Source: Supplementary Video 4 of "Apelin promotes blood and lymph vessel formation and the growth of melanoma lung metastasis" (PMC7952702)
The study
The authors stably transfect mouse B16 and human A375 melanoma cells with an apelin-encoding vector or an empty control vector, and test what apelin, a ligand of the APJ receptor, does to cell behaviour in culture and to lung metastases in mice.

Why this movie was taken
It is part of the 3D invasion assay, here with A375 cells. A single-cell suspension was mixed into collagen I gel (1.7 mg/ml, 30,000 cells/ml) and filmed by time-lapse phase contrast with a 10x objective at 37 °C and 5% CO2. Left panel, A375-Mock: control vector. Right panel, A375-Ap: apelin-overexpressing. There is no fluorescent marker; grey levels are phase contrast only. The printed clock runs from 0 h to 118 h. The methods give one image every 10 min for 3 days, which does not match this clock, so the exact frame interval is uncertain. Scale bar 100 µm.

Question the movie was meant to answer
How do the cells in each panel behave in the collagen gel over time, and do the two panels differ in cell arrangement or spreading?

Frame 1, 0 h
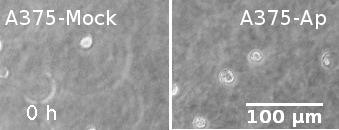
Human A375 melanoma cells are suspended singly in a collagen I network, a simple stand-in for the dermal matrix that a melanoma must cross. In such gels, cells generally grip fibrils through integrins, push out actin-driven protrusions, pull with actomyosin, and squeeze through pores or widen them with proteases; they also divide, so a lone cell can become either a cohesive colony or a set of scattered invaders. Apelin is a secreted peptide that signals through APJ, a G-protein-coupled receptor linked in other cells to Akt and ERK signalling and to migration. The overexpressing cells could therefore stimulate themselves and their neighbours, provided they carry the receptor, which this movie cannot show. The comparison asks whether that changes how cells spread, move and arrange themselves.

At 0 h the cells in both panels are still rounded, roughly 15–20 µm across, isolated and without clear protrusions, as expected of cells detached for embedding that have not yet built traction on the fibrils. The control field holds one well-defined cell plus others at its edges; the apelin field holds about five separate cells. Broad rings in the control panel are probably cells at other depths, so these starting counts say nothing about apelin. No difference in behaviour is visible yet.

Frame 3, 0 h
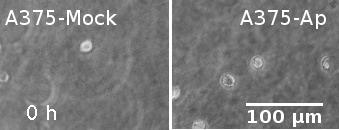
The cells remain single, rounded and without clear protrusions, so neither population has visibly begun to invade while the clock still reads 0 h. Nearly all of them shift the same way by about 5 µm in both panels, which points to the gel settling or the stage drifting as the culture warms, not to migration: self-driven cells would move in different directions and usually elongate first. One apelin cell near the centre shifts a few micrometres further than its neighbour, but its outline stays round, so local gel deformation could explain this as well as early movement.

This lag is plausible biologically. Freshly embedded cells generally need time to engage fibrils through integrins and to rebuild a polarised actin cytoskeleton before they can pull on the matrix. Whether apelin shortens that lag cannot be judged yet.

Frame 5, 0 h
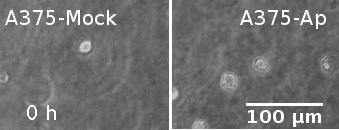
One apelin cell may be starting to test the matrix. The cell near the centre moves about 5 µm, while its nearest apelin neighbour, roughly 45 µm away, shifts only 1–2 µm and the cell farther to the side stays put. The shared drift has therefore largely stopped, which makes whole-gel movement a weaker explanation for this cell's displacement than it was earlier, although local slackening of the collagen remains possible.

The moving cell's outline becomes less even, and its neighbour looks slightly broader with altered internal texture. Actomyosin could be reshaping the cortex through small blebs or ruffles as the first integrin contacts form, but a slight focus change would also alter these edges. Neither cell has a stable protrusion or a long axis, so this is not yet invasion.

The central control cell stays compact and nearly stationary. With one cell moving and the clock still at 0 h, an apelin effect cannot be inferred.

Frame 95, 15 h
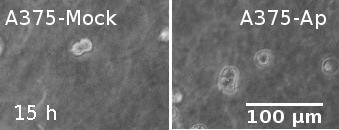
Both populations are now proliferating, and the daughters stay together instead of dispersing. The larger apelin cell of the central pair widens during the first hour and becomes two touching, near-equal round cells at about 2 h. The control cell does the same at 8 h, turning from a round body of about 20 µm into two smaller lobes within half an hour. Division is the likeliest explanation in both, since no second cell is seen approaching, although one could have been hidden at another depth.

Neither pair then holds one shape. The apelin daughters close into a single outline by 3 h, reappear as two lobes at 7–10 h and merge again, reaching about 28 × 38 µm at 15 h. The control pair likewise merges at 9–12 h and is two-lobed at 13–15 h. The daughters are probably rolling over and flattening against each other, so cell–cell adhesion outweighs their grip on collagen. N-cadherin is a plausible link: A375 spheroids raise it while E-cadherin stays very low (PMC10814891).

The undivided apelin neighbour wanders up to about 25 µm and turns back, ending within 10 µm of its start, while the edge cell stays put. This favours self-driven movement over the gel slackening considered earlier. It stretches at 13–14 h but is round again by 15 h, so polarity is not sustained. One division per panel cannot show an apelin effect.

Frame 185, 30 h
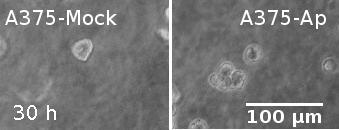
The two clusters begin to differ: the control cells pack together, while the apelin cells keep rearranging. In the control, the two daughters round up at 17 h, merge into one outline by 20 h, and appear as three cells at 23 h. One is larger than the other two, so probably only one daughter had divided, although a fourth cell could be hidden. By 25 h they have recompacted into a mass roughly 27–30 µm across, as expected if cell–cell adhesion and cortical tension outweigh pull on the collagen.

The apelin pair has probably divided again. A third lobe appears at 17 h, and from 19 to 29 h a small round cell sits on the side facing the wandering neighbour. The cluster then spreads to nearly 50 µm with three or four lobes at 30 h.

That neighbour moves in and touches the small cell from about 19 h, making a chain that lasts some six hours. It looks two-lobed for a moment at 23 h, either a fold or an unresolved division, elongates at 25 h and pulls away by 26 h. Apelin cells can therefore touch for hours without being captured, as if contact adhesion between non-sisters is weak or slow to mature.

The earlier similarity between the pairs has gone, but one cluster per panel still cannot establish an apelin effect.

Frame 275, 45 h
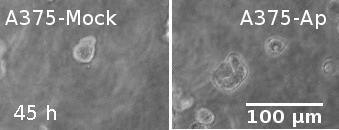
The apelin cluster now compacts into a cohesive colony, so packing is not unique to the control. At 31–33 h it shows about four cell-like compartments with deep clefts, in keeping with further division, although mitosis itself is not seen. By 37 h the outer clefts close into a smooth rim, as expected if cells widen their contacts and tighten a shared actomyosin cortex. Boundaries remain visible inside. The colony still reshapes, reaching about 45–50 µm with a fresh lobe at 45 h, but sheds no invader.

The control cluster, near 30 µm for most of this time, makes its first real bid to spread. At 40 h it stretches to 45–50 µm with pointed ends, as if cells on opposite sides pulled on collagen, then draws back. It puts out a taper at 42 h, is compact again at 43 h, and has a new lobe at 45 h. More cells or flatter cells could explain the apelin colony's larger area.

The apelin neighbour touches the colony again at 33–35 h and again leaves, moving about 24 µm between 35 and 37 h. Its pointed extension at 40 h soon disappears, and it then stays almost in place. Individual motility thus coexists with colony cohesion.

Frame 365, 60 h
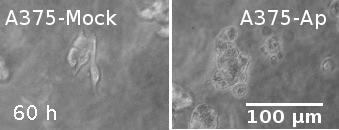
The control cluster now breaks its cohesion and releases a cell, so the earlier picture of a tightly packed control colony no longer holds. A small round cell bulges out on one side at 47 h and is taken back by 50 h. A different one leaves the opposite side at 49 h, while the first is still outside. From 53 h a clear gap separates this second cell from the cluster; it is 15–20 µm at 55 h and widest, near 25 µm, at 56 h. The cluster itself extends a tapered protrusion from 54 h and several pointed ones by 60 h. The free cell then lengthens back towards the cluster, apparently touches it again by 58–59 h, and by 60 h is a spindle nearly 70 µm long lying along its edge. This shape suggests adhesion to collagen and actin-driven polarity, probably mesenchymal movement.

The apelin colony also tests its bonds. A cell stretches out of one end at 53 h, hangs by a narrow contact until 57 h and is drawn back by 58 h. By 60 h the colony is a lobed strand about 90 µm long with rounded cells at its ends. Proliferation and rearrangement probably both contribute, but mitosis is not resolved.

The solitary apelin cell keeps to one place and gathers small round bodies from 50 h, suggesting blebbing, perhaps early death. So far, apelin cells are not clearly more dispersive than control.

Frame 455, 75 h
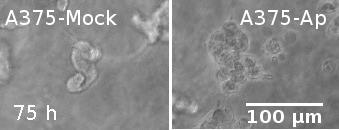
The control cells regroup instead of dispersing: the spindle cell, already back in touch through its long process, draws its body into the cluster between 63 and 65 h, so the separation was temporary. The cells then surround a central gap, extend pointed protrusions at 67–70 h, and retract most of them into a smooth, curved chain about 65 µm long by 75 h. Such cycles suggest that actin-driven traction and cell–cell adhesion stay closely balanced. A neighbouring control cluster branches, and a faint strand runs from it towards the chain. This is probably collagen bundled by traction, although an out-of-focus protrusion is possible.

The apelin colony keeps its length near 90 µm but broadens, with more rounded compartments, consistent with proliferation. It also probes the matrix: a tapered process appears at 67 h, an elongated cell bridges the space to the cluster below at 70 h and is gone by 73 h, and fine spikes project sideways at 75 h. None becomes a lasting escape. The granular solitary cell stays put, strengthening the case for decline.

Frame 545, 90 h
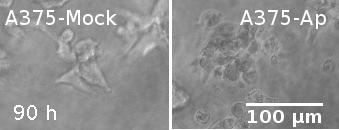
The apelin colony now loosens and releases a cell that stays out, unlike the failed probes before 75 h. A slender cell pushes out from one end at 80 h and swells at its far tip by 83 h. By 85 h it has rounded up just outside the colony, where it remains at 90 h. At the opposite end, cells string out towards the cluster below at 83–87 h, then a gap reopens. The main mass shortens and broadens, with individual cells more distinct and fine spikes at its rim, so cell–cell adhesion has probably weakened relative to traction on collagen. Proliferation may add to this crowding.

The control cluster instead appears to gain a cell. A body first faintly visible outside at 80 h is linked to it by a long process at 83 h and draws in over roughly 30 µm, becoming two-lobed at 90 h. A returning cluster cell cannot be excluded. Other control cells flatten into sharp-cornered, triangular shapes, suggesting firm adhesion at their tips, while most apelin cells stay rounded. Spreading and dispersal therefore do not go together here.

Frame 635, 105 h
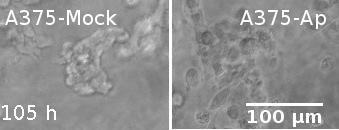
The apelin colony opens into a looser network, so its release of a single cell now looks like the start of wider dispersal. That cell probably lengthens into a spindle by 95 h, and by 105 h cells are strung along this flank. A round cell stands clear at the side by 100 h and becomes oval, while a large spindle at the opposite edge, visible from about 101 h, reaches towards the cells below. Some could have come from another depth. The colony also spreads against and around the granular solitary cell, which has not moved, so that cell is overtaken and does not join by its own migration. Gaps widen between rounded interior cells, which suggests weaker cell–cell adhesion or stronger pull on collagen, and the elongated edge cells revise my remark that dispersal here proceeds without spreading.

The control cluster extends a thick arm to its neighbour by 94–95 h and holds it past 100 h; a thin process from the control group on the other side also reaches it at 95–97 h. By 105 h its pointed tips have retracted, the arm looks detached, and the cells form one lumpy mass. Actomyosin contraction with loss of matrix grip is likely; the bumpy rim could also reflect blebbing or stress. Cohesion now differs clearly, but with one main colony per panel this is not proof of an apelin effect.

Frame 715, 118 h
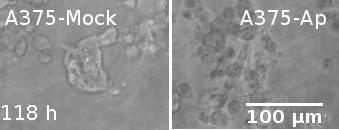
The control cluster recovers its grip, so the lumpy contraction at 105 h was a passing state, not lasting stress. By 107–112 h its cells form a taut, smooth-edged sheet with pointed corners, as expected when adhesions anchor the corners against actomyosin tension. The arm regains the neighbouring cluster at about 111 h and breaks away again by 116 h. The lower corner retracts by 114–116 h, leaving small bodies outside that may be torn-off cell fragments. The control group across from that link holds out a process from about 106 to 112 h that appears to reach the sheet, yet ends as separate rounded cells by 118 h, so control cells can loosen too.

The apelin colony keeps reshuffling into a loose field of mostly rounded cells that now runs into the cells below. The large spindle is no longer distinct by 109 h. Pale parallel strands run through the colony, clearest at 116–118 h; they are probably collagen aligned by traction, or thin cell processes. The granular cell is lost in the crowd that overtook it, while the cell at the side edge is still single and in place.

Overall, the apelin field ends looser and more crowded, the main control cluster more cohesive and spread. Differing starting cell numbers prevent attributing this to apelin.

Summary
Single A375 melanoma cells build multicellular groups in collagen by dividing, probably holding one another, and pulling on fibrils. The balance of these forces sets whether a group packs, spreads or sheds cells. At 0 h, both populations are rounded singles. One apelin cell has apparently divided by about 2 h and the control cell by 8 h, and the daughters stay in contact.

The control cluster is mostly compact until about 45 h, apart from a brief stretch at 40 h. It lets go of a cell at 49–53 h, which becomes a spindle, touches again by 58–59 h and is reabsorbed by 63–65 h. The cluster then alternates between pointed extension and contraction. After a lumpy contraction at 105 h it respreads, ending at 118 h as an anchored sheet with a stubby outgrowth.

The apelin cluster grows through a compact colony (37–45 h) to a lobed strand (60 h). Cells that stretch out earlier are drawn back, but one leaves around 80–85 h, and from 95 h the colony opens into a loose field of mostly rounded cells that runs into neighbouring cells by 118 h. Cell division, integrin adhesion and actomyosin tension are inferred here, not labelled.

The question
The movie answers this partly. The panels do differ in arrangement: from 90 to 118 h, control cells form cohesive, sharp-cornered groups, while apelin cells lie as many separate, mostly rounded bodies over a wider area. The 90 h and 118 h frames show this best; at 15–37 h both populations are compact. Spreading of individual cells is, if anything, clearer in the control, so apelin cells are more scattered without being consistently more elongated. Control cells also loosen (53–58 h, and the side group at 118 h). In the companion film of B16 cells, the control colony stays a smooth ball to 119 h while the apelin colony grows spikes from about 83 h and has an elongated cell beside it from 103 h; the apelin cells are again the more invasive, but the control behaves quite differently from the A375 control. One main colony per panel, more apelin cells at the start and cells at other depths mean that this movie cannot attribute the difference to apelin.

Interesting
1. A control cell separates from its cluster and rejoins (about 53 to 58 h, body reabsorbed by 65 h). The visible gap reaches some 25 µm, so adhesion may be reversible, although a process too thin to see may have kept them connected. I am fairly confident of the rejoining, less so of complete separation. Membrane and cadherin labels in 3D, with blocking of N-cadherin, the cadherin that A375 cells raise in 3D culture (PMC10814891), would test this.

2. Pale parallel strands cross the apelin colony at 116–118 h. Cells may have aligned collagen into tracks, but these could be cell processes; my confidence is low to moderate. Reflection or second-harmonic imaging with an actin label would distinguish them, and myosin inhibition would test for traction.

3. Two apelin cells never visibly found a colony. The one at the side edge stays single and nearly stationary from 0 to 118 h. The other wanders, touches the colony twice (19–26 h and 33–35 h), stops at about 37 h, becomes granular with small round bodies from 50 h and is overtaken by the colony from about 88 h. The first may be arrested or lack contact signals, and the second is probably dying. The behaviour is clear, the causes uncertain. Viability and cell-cycle reporters, with APJ staining, would help.

